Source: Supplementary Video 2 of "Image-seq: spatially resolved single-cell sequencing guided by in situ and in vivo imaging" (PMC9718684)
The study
The authors combine a multiphoton microscope with a laser that etches a small channel through bone, so that a micropipette can be brought to chosen places in mouse bone marrow to collect cells for single-cell RNA sequencing.

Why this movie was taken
It documents the collection step for stromal cells in a CXCL12-DsRed mouse. Red is DsRed in CXCL12-expressing marrow cells; gray is second-harmonic generation (SHG) from bone collagen. The micropipette also appears red (the protocol coats pipettes with a fluorescent label) and is outlined in white; it was inserted through the opening and placed next to the target cells before recording. It is connected to an air syringe for suction. In the stromal protocol, the mouse is perfused with EDTA, then digestive enzymes, and incubated about 20 min at 37 °C before sampling; the site is probably the skull (calvarium), but the caption does not say. Single panel, scale bar 50 µm. The time between movie frames is not stated.

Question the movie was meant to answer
What happens to the red cells, the bone and the pipette when suction is used, where and when?

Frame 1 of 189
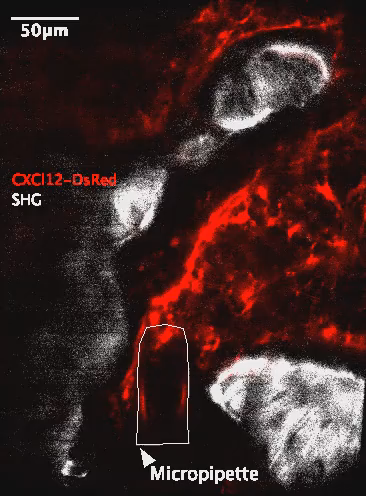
The tissue is bone marrow in a mineralised cavity, held together by stromal cells that make CXCL12. In other work, most such cells are reticular cells with long processes that crowd around sinusoids, follow matrix fibres and join into one continuous network [PMC6023894], and their CXCL12 retains blood stem cells and B-cell precursors through the receptor CXCR4. The unlabelled spaces between DsRed processes are therefore probably packed with blood-forming cells. Collagen in the surrounding bone gives the SHG signal.

Because these cells are anchored to matrix and neighbours, suction alone would struggle to free them. EDTA removes the calcium that cadherins need, and enzymes cut the matrix; the experiment tests whether the loosened cells can then be drawn from one chosen spot.

The network still looks continuous despite digestion: DsRed cells form a dense cord over 100 µm long, with branched cells and fine processes in the marrow beside it. The cord follows a dark strip next to bone, perhaps a vessel lumen, though nothing here labels endothelium. The pipette, roughly 40 µm wide, has its mouth against the cord. A thinner DsRed strip with rounded bodies continues from the cord past the mouth, between the pipette's outer flank and bone, so some stroma probably lies beside the pipette rather than in front of it. DsRed signal already lies inside its outlined tip, from cells in the mouth or overlapping it. One frame cannot show whether suction has begun.

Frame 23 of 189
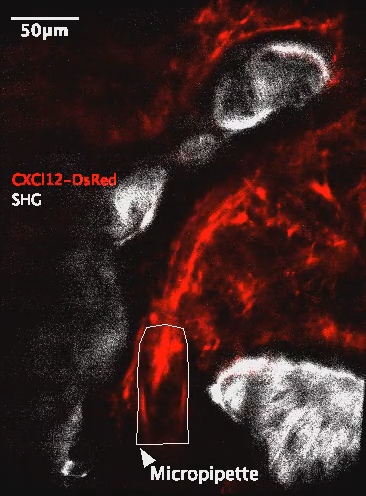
Suction has begun, and it draws the stromal cord into the pipette in one abrupt step, as connected tissue rather than as loose single cells. Nothing moves until frame 14. From frame 15 the tissue at the mouth extends inward as a tapered tongue, which reaches about 45 µm by frame 23, up from roughly 15 µm. Each displayed frame blends about ten successive images, and the tongue brightens evenly over just that span, so most of it probably entered almost at once. The bone and the streaks along the pipette walls (probably its coating) stay in place, so the tissue moved, not the pipette.

Label also appears far behind the tongue at the same moment, as a faint curved band across the pipette about 85 µm from the mouth. Some DsRed material was probably swept there in the first pull, though dislodged coating could also explain it.

Outside, the cord holds its place until about frame 21. A second, fainter strand then appears on its bone-facing side while the original dims, which is probably the same cord starting to shift sideways rather than splitting. Hazy DsRed signal spreads beside the mouth at the same time, so the pull is starting to reach tissue beside the cord. Digestion has probably weakened the cord's anchorage more than its internal cohesion.

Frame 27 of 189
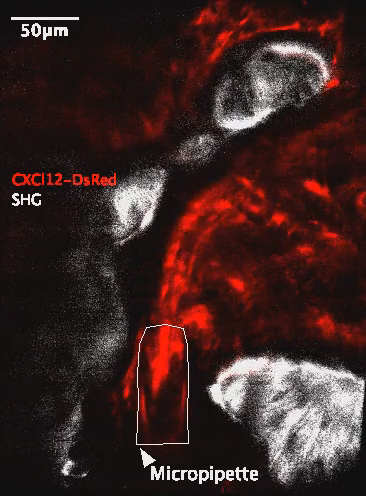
Suction now displaces the marrow as a whole, while tissue inside the pipette advances only about 3 µm. The stromal cord is jumping sideways toward bone by roughly 10–17 µm, into the dark strip. The bright bone-facing strands are its new position and the thinning inner strand its old one, shown together because successive images are blended. The dark strip therefore yields easily, as a fluid-filled space would.

Other stroma jumps with it from about frame 22. A dense clump forms at the rim of the mouth, probably cells and processes compressed as they are pulled toward the opening, and it may partly plug it. Cells deeper in the marrow shift 4–8 µm, toward the cord rather than straight toward the mouth. Even at the deep tip of the upper bone, over 150 µm away, a DsRed cell moves into view against the bone surface. Changes this widespread at one moment fit tissue held together by cell contacts or matrix, although the unlabelled cells and fluid between could also carry the pull.

The DsRed strip beside the pipette's outer flank stays where it is and is losing its link to the cord, so the pull does not reach every part of the network equally. Bone and pipette stay steady.

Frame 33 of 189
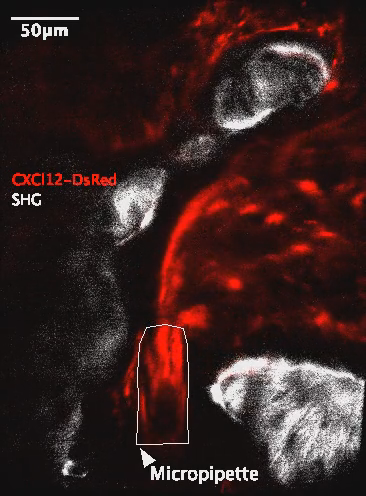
The stromal cord settles in its new place as a thin, smooth band under probable tension, while the tissue inside the pipette widens rather than advances. The last trace of its former position fades by about frame 31, leaving one band along the bone-facing edge that creeps a few micrometres farther toward bone. The sideways jump is therefore followed by slow give, as expected for a soft tissue still under load. Inside, the pointed tongue becomes two or three parallel strands across more of the lumen, with a blunter end slightly nearer the mouth. Cord tissue may be entering and packing behind the leading cells, though the strands could also be rotating.

The stromal clump at the rim holds steady until about frame 32, which supports a partly obstructed mouth. Deeper DsRed cells keep shifting a few micrometres toward the cord, and their bodies stand out as the hazy signal between them fades. Their fine processes may be stretched, detached or blurred by movement; the persistent drift suggests that mechanical coupling remains. The cell at the tip of the upper bone also begins to slide along the bone surface. No cell visibly breaks free, and the bone stays fixed.

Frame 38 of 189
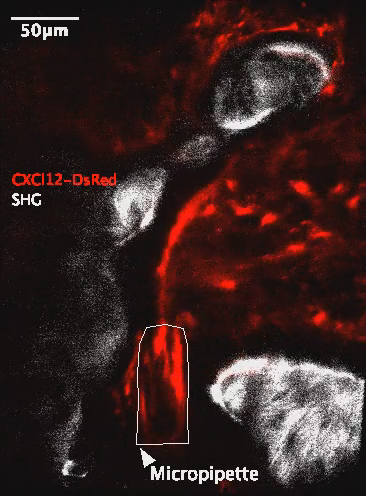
The partial plug at the mouth gives way, and stromal tissue moves into the pipette again. Inside, the DsRed strand along the marrow-side wall reaches roughly 10–12 µm deeper, while the centre of the lumen darkens and a shorter strand stays near the mouth. The captured tissue is therefore probably shearing into separate strands.

The clump at the rim, steady until frame 32, now loses brightness at an even rate. With ten-image blending, this is what a single sudden departure looks like, so the clump probably left in one step rather than shrinking slowly. It may have been taken into the mouth, since the captured strand lengthens at the same time, but no cell can be followed across the rim. The cord just outside narrows to a faint thread but stays continuous, as expected if it is stretching or being depleted faster than tissue behind replaces it.

Deeper stromal cells move another 4–7 µm toward the cord. The one nearest the mouth becomes elongated along its direction of travel, which suggests that remaining attachments pull on it. A cell on the tip of the upper bone slides several micrometres along that bone in the same sense, so the pull reaches the bone surface too. The bone itself stays fixed.

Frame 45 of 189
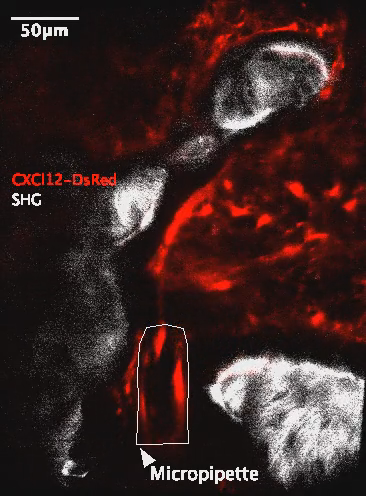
The stromal cord is close to parting at the pipette mouth, and the captured tissue has split from what remains outside. Just outside the mouth, the cord fades to a barely visible thread spanning about 35 µm. Inside, the marrow-side DsRed strand loses its connection to the mouth: its bright trailing end lies about 25 µm inside by frame 45, with only faint signal behind. The gap deepens evenly and is complete by about frame 43, so the strand probably broke away in one step whose record is spread by image blending, close in time to the loss of the rim clump, which is gone by frame 41. This makes it the first piece that looks separated from the marrow, although a link outside the optical section could persist. A shorter strand still joins the thread at the mouth.

The cord's remaining thick end no longer lines up with the mouth; it bulges about 5 µm farther into the dark strip beside bone, continuing its earlier creep. The thinning link has probably shed load, while marrow pressing in from the side displaces the cord. Deeper cells do keep drifting 3–6 µm toward it, and the nearest one gains a hazy leading extension, perhaps a stretched process. A DsRed cell keeps sliding along the tip of the upper bone as well. Suction may therefore now act partly through fluid in the strip.

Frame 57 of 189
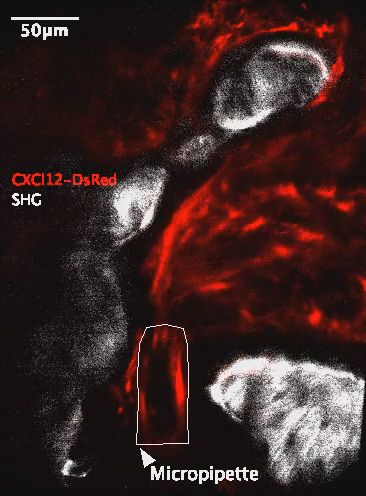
The first link between captured and remaining stroma seems to part, and a second pull then draws the marrow toward the pipette more broadly. Through frame 51 the thread fades out and the short strand inside the mouth shrinks to a spot and vanishes. It is not seen travelling deeper, so it may have been aspirated too quickly to resolve or left the optical section.

From frame 53 the cord sends new strands toward the mouth. By frame 57 its bright end lies about 20 µm closer, and faint DsRed streaks reappear just inside. Renewed suction or release of a blockage could explain this; the pressure is not shown.

Deeper stromal cells, nearly still at first, now shift roughly 4–8 µm toward the cord. Many become streaks that converge on it, which is what moving cells look like when successive images are blended, so the streaks trace the direction of flow. The pull reaches around the tip of the upper bone: one DsRed cell there has slid about 15 µm along the bone toward the cord since it appeared, and a second lies behind it. Bone stays fixed, making whole-sample drift unlikely. Digestion has evidently left enough coupling to move marrow collectively, including cells lying against bone.

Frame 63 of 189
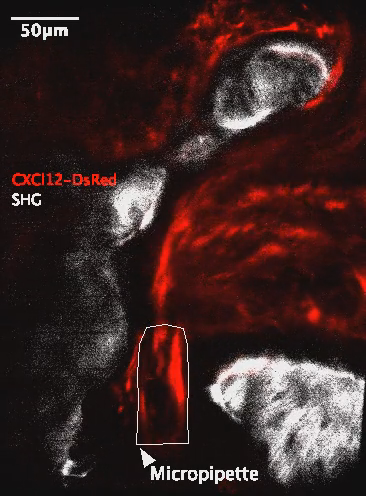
The second pull now reconnects the remaining stroma to the pipette and brings a brief surge of tissue through its mouth. The cord fills the faint gap with a DsRed band that reaches the mouth, and the marrow-side strand brightens back up to the mouth from about frame 58, while its deep end barely moves. New tissue is therefore probably packing behind the captured piece.

At frame 62 a wavy strand appears within one frame in the centre of the lumen, reaching about 35 µm inside, and the deeper lumen brightens with it. So sharp a change in blended images means that one single image caught a large DsRed mass inside the pipette. Stroma is therefore probably being swept through faster than the imaging can follow, rather than growing slowly inward.

In the marrow, one deeper stromal cell shifts about 8 µm toward the cord, and its neighbours become streaks. The elongated cell nearest the mouth fades out between frames 58 and 61 without visibly entering; it may have been carried off quickly or displaced in depth. Two DsRed cells slide and flatten along the tip of the upper bone, whereas a rounded cell near the lower bone hardly moves. Tissue coupled to the cord is thus shearing past stroma that is better anchored or less exposed to the pull.

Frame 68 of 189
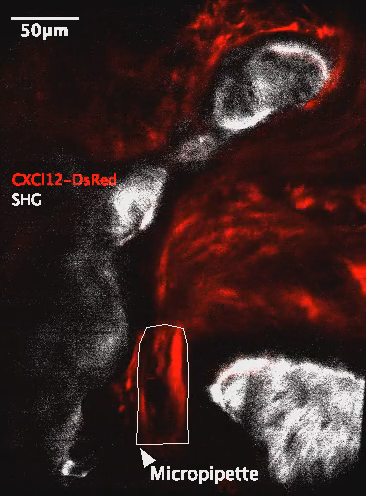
The stromal cord is running down again, and the pull now seems to reach marrow on the other side of the mouth. The cord thins and dims steadily, and its link to the mouth fades by about frame 67. Inside, the marrow-side DsRed strand stays bright up to the opening, while its deep end does not advance. The central strand is unchanged since frame 62; blending still carries the surge recorded then, so it need not be tissue lodged there. Some cord tissue has probably been taken in, since the cord fades where it meets the mouth, but no cell is seen crossing the rim.

The rounded cell near the lower bone, which looked better anchored before, now shifts roughly 6–8 µm, stretching into a slanted streak as it moves away from the bone and slightly toward the cord. From about frame 66, another elongated DsRed profile appears between it and the mouth, probably carried in from elsewhere in the marrow. Cells in mid-marrow mostly lose contrast or turn into streaks, as expected if they keep moving while images are blended. The slanted streak's movement is not straight toward the mouth, which suggests neighbouring tissue is dragging it. Bone stays fixed.

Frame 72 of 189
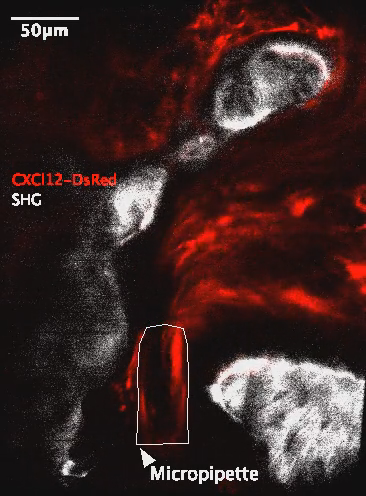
The original stromal cord is now spent in this section, and the pipette draws on marrow that lay behind it. The last DsRed band beside bone fades through frames 68–71 and is gone by frame 72. The marrow's edge retreats only about 2–5 µm along most of the dark strip but 13–18 µm next to the mouth, so tissue was probably removed or displaced mainly there.

Two sets of stromal streaks now curve toward the marrow-side corner of the mouth. Those in mid-marrow brighten abruptly between frames 71 and 72, and a thin strand runs from their region down to the opening. The cell near the lower bone lengthens, almost joining the neighbouring profile in an arc that bends toward the mouth. This supports the idea that linked or matrix-bound stroma is being reoriented along the pull.

Inside, the central strand disappears at frame 72, exactly one blending window after it appeared, so it marks the end of a momentary surge rather than tissue lost now. The marrow-side strand narrows and its bright deep end now lies about 43 µm from the mouth, some 12 µm shorter than at frame 68. No DsRed tissue is seen being pushed out, so its leading part may have gone deeper. No cell is seen entering.

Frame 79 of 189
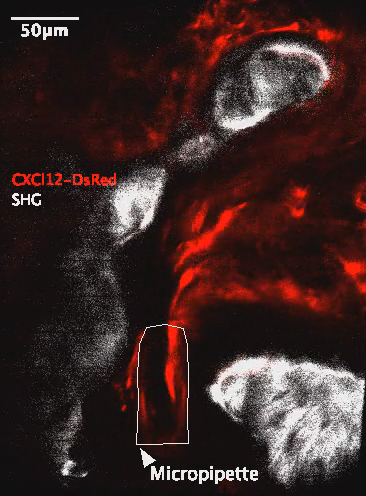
The marrow behind the spent cord is now joined to the pipette by its own stromal strand, which supports the earlier idea that linked stroma realigns along the pull. Mid-marrow streaks gather into one sharp, steeper strand. Below it, a teardrop-shaped DsRed profile, probably a cell body or a bundle of processes, brightens from about frame 73 and tapers to a thread reaching the mouth. It rises within about one blending window, so it probably arrived in a sudden step and then held still. The sharpening of strand and teardrop together suggests that the marrow has stopped flowing.

Inside, the captured strand shifts about 5 µm off the marrow-side wall, and its deep end reaches roughly 11 µm farther. It is therefore not simply stuck to the glass, and fresh tissue may be feeding in behind it.

The stroma near the lower bone slides several micrometres toward the mouth while breaking into fainter pieces. A deeper rounded cell splits into two spots from about frame 77, the old one dimming and a new one growing about 12 µm nearer the upper bone, so this cell is probably jumping away from the pipette. Part of the marrow may thus be springing back even as the new link holds.

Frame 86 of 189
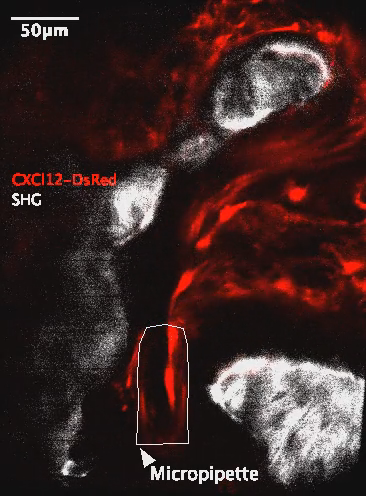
The marrow slips in one brief step and then holds again, which fits a stromal link that resists suction until something gives. Around frames 81–83 the mid-marrow strand loses its lower part, opening a DsRed-poor gap of roughly 20 µm above the teardrop-shaped profile, and it hardly changes after that. Its upper end stays in place, so the strand did not simply recoil; the missing part probably tore away or was stretched too thin to see.

The deeper cell completes its jump of roughly 10 µm toward the upper bone by frame 84, becoming one compact body with short processes. Its two spots were old and new positions blended together, so this is movement within the section, not rotation out of it. The jump and the slip overlap in time, and both leave tissue farther from the mouth, as expected if a loaded connection partly let go. The marrow edge also lies 3–7 µm farther from the bone. A long stromal arc appears behind the strand, continuing toward streaks below the upper bone, so the pull now draws on tissue around that bone.

The teardrop keeps its thread to the mouth, so this link holds. Inside, the captured strand reaches only about 6 µm deeper and thickens toward that end, suggesting little new tissue has entered.

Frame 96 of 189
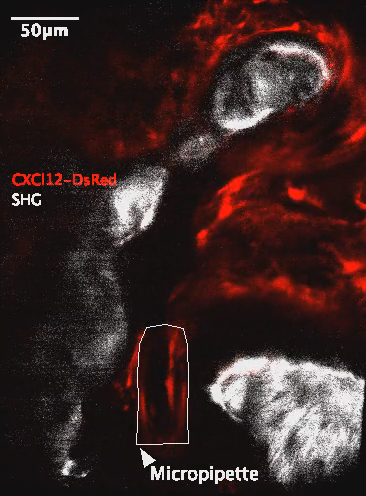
The second stromal link, which held through the last slip, now fails, so this section again shows no clear connection between marrow and pipette. The teardrop-shaped profile is stable to about frame 87 and then loses brightness at an even rate, leaving only haze by frame 96. That fade lasts one blending window, so the teardrop probably left in a single step near frame 87 instead of thinning gradually. The captured strand inside starts to fade a few frames later, from about frame 90, while its deep end does not advance. This order, link first and captured tissue next, fits a strand that broke outside the mouth and was then free to be swept in. No cell is seen sliding past the rim, so loss from the section remains possible.

The stroma behind does not follow. Two mid-marrow cell bodies stay joined by a process and shift only about 5 µm, away from the mouth, probably a small elastic recoil as load drops. The outer part of the arc beside them fades, and a process appears on the compact deeper cell by frame 96. Streaks of stroma now curve around the tip of the upper bone, so tissue there is still being drawn or is flowing. Lower stroma dims with little travel, suggesting that the pull is weakly transmitted here. Bone stays fixed.

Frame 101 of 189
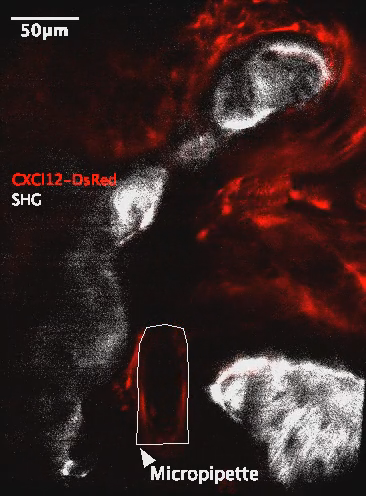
The pipette lumen clears as the captured stroma leaves the optical section, most likely swept deeper once its link to the marrow was gone. The DsRed strand dims at frame 97, breaks into short pieces at frame 98 and is gone by frame 99; the fade began near frame 90 and lasts one blending window, so the exit itself was probably sudden. It cannot be followed, but nothing emerges at the mouth. The wall streaks and the faint curved band about 85 µm inside persist, which makes a focus shift of the pipette unlikely. The band closes the outline of the bore, so the pipette probably leaves the imaged plane there and tissue drawn farther would not be seen.

Outside, the faint stroma nearest the mouth disappears, leaving the nearest visible tissue roughly 20 µm farther away. The lower arc is replaced by a slanted streak beside the lower bone, away from the pipette. The two mid-marrow cells lose brightness while other DsRed profiles grow behind them, farther from the mouth. These are probably the same tissue before and after a rapid backward move, blended together, as expected when stretched marrow loses its load. Removal of the front cells, with deeper ones exposed, could look similar. The bone stays fixed.

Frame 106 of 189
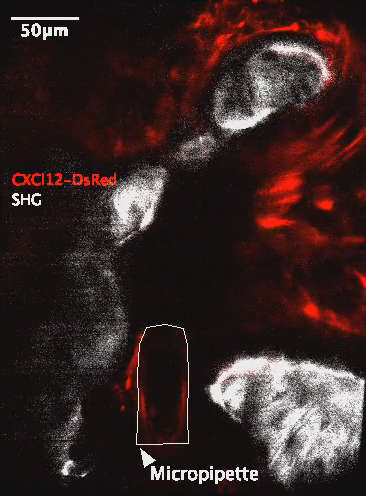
The marrow loses its pipette-facing front in this section, and a new stromal face stands deeper in the cavity. By about frame 104 the mid-marrow arc and its lower tip are gone, moving the visible edge back roughly 30–40 µm; the nearest distinct stroma now lies about 100 µm from the mouth.

The old front fades over the same eight to ten frames in which the new face brightens, which is how a single jump looks when ten images are blended. The marrow therefore probably changed position abruptly, starting near frame 95. Snap-back of tissue released by the broken link fits best: the lumen stays dark, with none of the brightening that earlier entry caused, and the lower streak also settles away from the pipette, condensing into a rounder body with short extensions. Rapid aspiration or folding out of the section cannot be excluded, since no tissue can be followed.

Behind the new face, stroma between it and the upper bone still forms smooth streaks that curve around the bone's deep tip, so this tissue has been pulled along the bone. Only the sheet on the far side of that bone has kept its place, consistent with shielding by the bone, greater distance or firmer anchorage.

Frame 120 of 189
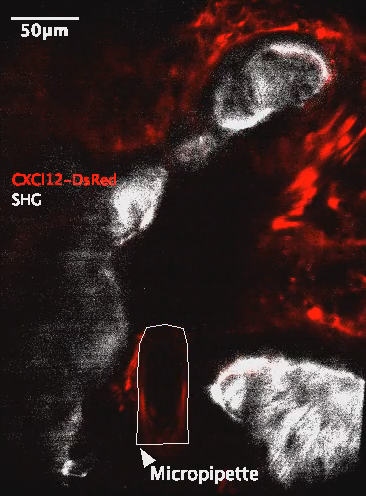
The remaining stroma is relaxing away from the pipette, as expected for a soft, partly digested tissue that has lost its load. The upper part of the front column retreats about 10 µm, its base about 7 µm and the deeper cell behind it about 6 µm, all in the same direction. The base and deeper cell slow after about frame 113, whereas the upper part keeps its pace. Slowing movement fits viscoelastic recoil, and the faster upper part suggests that it is drawn by something extra, perhaps stroma along the upper bone. The bone stays fixed. Gentle backflow could also push the tissue, but nothing leaves the mouth and the lumen remains dark.

The front cells shorten and stack into a steeper column that is still joined, so some cohesion survives digestion. Smooth streaks below the upper bone resolve into separate blunt bodies, probably as movement slows and averaging blur fades, though they may also enter focus. The lower stroma backs off about 4 µm, with scattered spots among its processes that could be broken or cross-sectioned fragments. No new tissue visibly enters, so effective suction on this section has probably stopped or weakened.

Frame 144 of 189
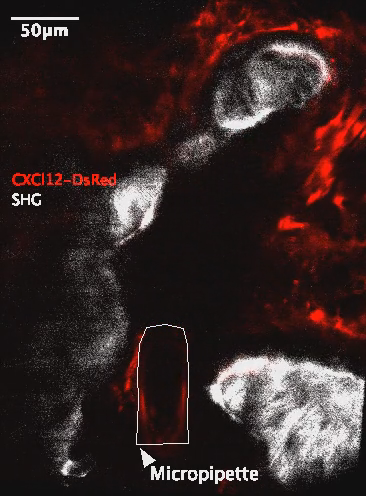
The remaining stroma keeps recoiling from the pipette, but it no longer moves as one unit. The upper part of the front column retreats about 15–20 µm, slowing only gradually. The blunt cell at its base and the deeper cell behind it shift only 4–5 µm. A gap therefore opens between column and base, growing to roughly 10–15 µm. Digestion has probably left links of uneven strength, and the upper cells may be drawn back by stroma along the upper bone, where neighbouring bodies shift the same way.

The column also becomes slimmer and breaks into narrower profiles, perhaps because it tilts or leaves the section. Lower stroma moves only about 2 µm. Slow relaxation still fits best, although gentle backflow could contribute. The bone stays fixed and the lumen dark, with no tissue seen entering or leaving the pipette.

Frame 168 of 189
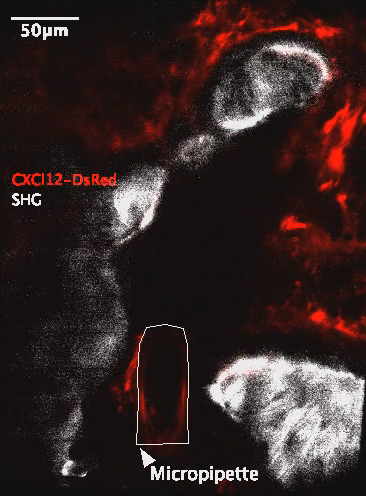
The remaining stroma keeps creeping back, ever more slowly and now almost only in the upper column, which continues to part from its base. The column's bright body drifts about 10 µm toward deeper marrow and the upper bone, less than in the previous interval, while the blunt base cell and lower stroma shift only about 1–3 µm. The gap between column and base widens by roughly 10 µm. Its lowest part withdraws slightly farther than the body, and the open loop of strands there shortens into a compact body with a small piece below, probably as stretched processes shorten or tilt out of the section.

This argues further against backflow, since the base and lower stroma lie closer to the mouth and should move at least as much. Slow viscoelastic recoil, with the column drawn by its remaining links to deeper stroma, fits better. The lumen stays dark and the bone fixed, so no further collection is visible.

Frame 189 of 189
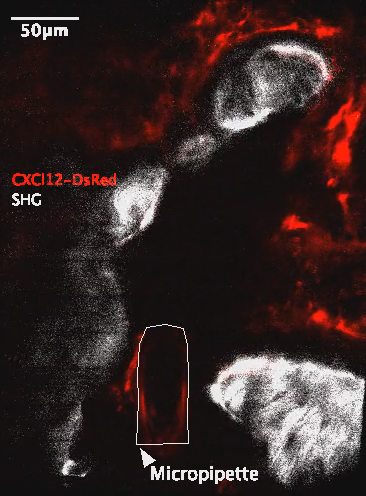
The remaining stroma has almost finished recoiling, and the marrow is settling with an emptied zone in front of the pipette. Only the upper column clearly moves: its bright body creeps another 6 µm toward deeper marrow and the upper bone, mostly before about frame 179. The small piece below it follows by only 2–3 µm, so their separation grows; the link between them is probably weak or already broken. The base cell and lower stroma shift by no more than about 2 µm. This decaying, uneven motion still fits slow viscoelastic relaxation of partly digested tissue.

The bone stays fixed and no stroma re-enters the dark lumen, so no renewed collection is visible. Distinct stroma now stops roughly 100 µm from the mouth. Overall, suction took in part of the adjacent cord as connected strands and then pulled the marrow behind it, including cells lying against the tip of the upper bone, before the remainder sprang back. Two groups of DsRed signal were left in place: the sheet on the far side of the upper bone, and the strip between the pipette's outer flank and bone, which the mouth passed by. A faint band of label still marks the bore about 85 µm inside, where the first pull left it. How much of the lost DsRed tissue was captured remains unseen.

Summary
CXCL12-expressing stroma behaves here as a partly digested but still connected tissue: it holds, gives way in sudden steps, and drags marrow behind it. Times are frame numbers, because the interval is not stated; each frame blends about ten successive images, so changes that seem to take ten frames were often abrupt. At frame 1, a dense stromal cord passes the pipette mouth. From frame 15, part of it enters as a tongue, and label reaches about 85 µm inside. From about frame 21, the whole marrow jumps: the cord shifts 10–17 µm sideways toward bone and a clump forms at the rim, which leaves from about frame 32. The cord's link to the mouth fades by frame 51. A second pull begins at frame 53, with a momentary surge of tissue in the lumen at frame 62; the cord is gone from this section by frame 72. A new stromal link forms by frame 79 and fails near frame 87. The lumen clears by frame 99, and the marrow front is replaced by one about 100 µm from the mouth by frame 104, probably by snap-back. The remaining stroma then recoils, ever more slowly, until frame 189.

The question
The movie answers this partly. DsRed stroma beside the mouth enters the pipette as connected strands (from frame 15), with further entry likely at about frames 33–38 and 57–63. Marrow behind it is dragged and sheared (frames 21–86), including cells that slide up to about 23 µm along the tip of the upper bone (frames 24–64). Captured tissue leaves view by frame 99, probably deeper into the pipette. The bone and pipette stay fixed throughout. A DsRed strip beside the pipette's outer flank and the sheet on the far side of the upper bone are not collected. The timing and strength of suction are only inferred from movement. With one optical section and no cell followed across the rim, the number of cells collected, their origin and their viability remain unknown, and the emptied zone reflects recoil as well as removal.

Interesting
1. Stroma moves collectively after digestion, so a sample may include cells from well beyond the mouth, as well as torn processes. In other work, these cells form a continuous network along matrix fibres, and standard digestion of whole marrow recovered only a few per cent of them [PMC6023894]. I am confident of the coupling, less so of its basis. Photoconverting cells at set distances and recovering them would map their origin; varying EDTA and enzymes separately would distinguish cell contacts from matrix.

2. Movement comes in jumps separated by holds, as if links load up and then fail. Syringe pulses could produce the same pattern. In the study's tibia movie, marrow cells enter singly and the gap at the mouth opens and closes again, whereas here the gap stays open. Recording pressure with faster, unblended imaging would separate tissue failure from suction pulses.

3. Recoil is uneven: the upper column retreats and parts from its base (frames 120–189). Links may differ in strength, with stroma that was drawn around the upper bone pulling the column back. I am moderately confident; tilting and backflow could contribute. Fast volumetric imaging with flow tracers, with and without digestion, would test this.

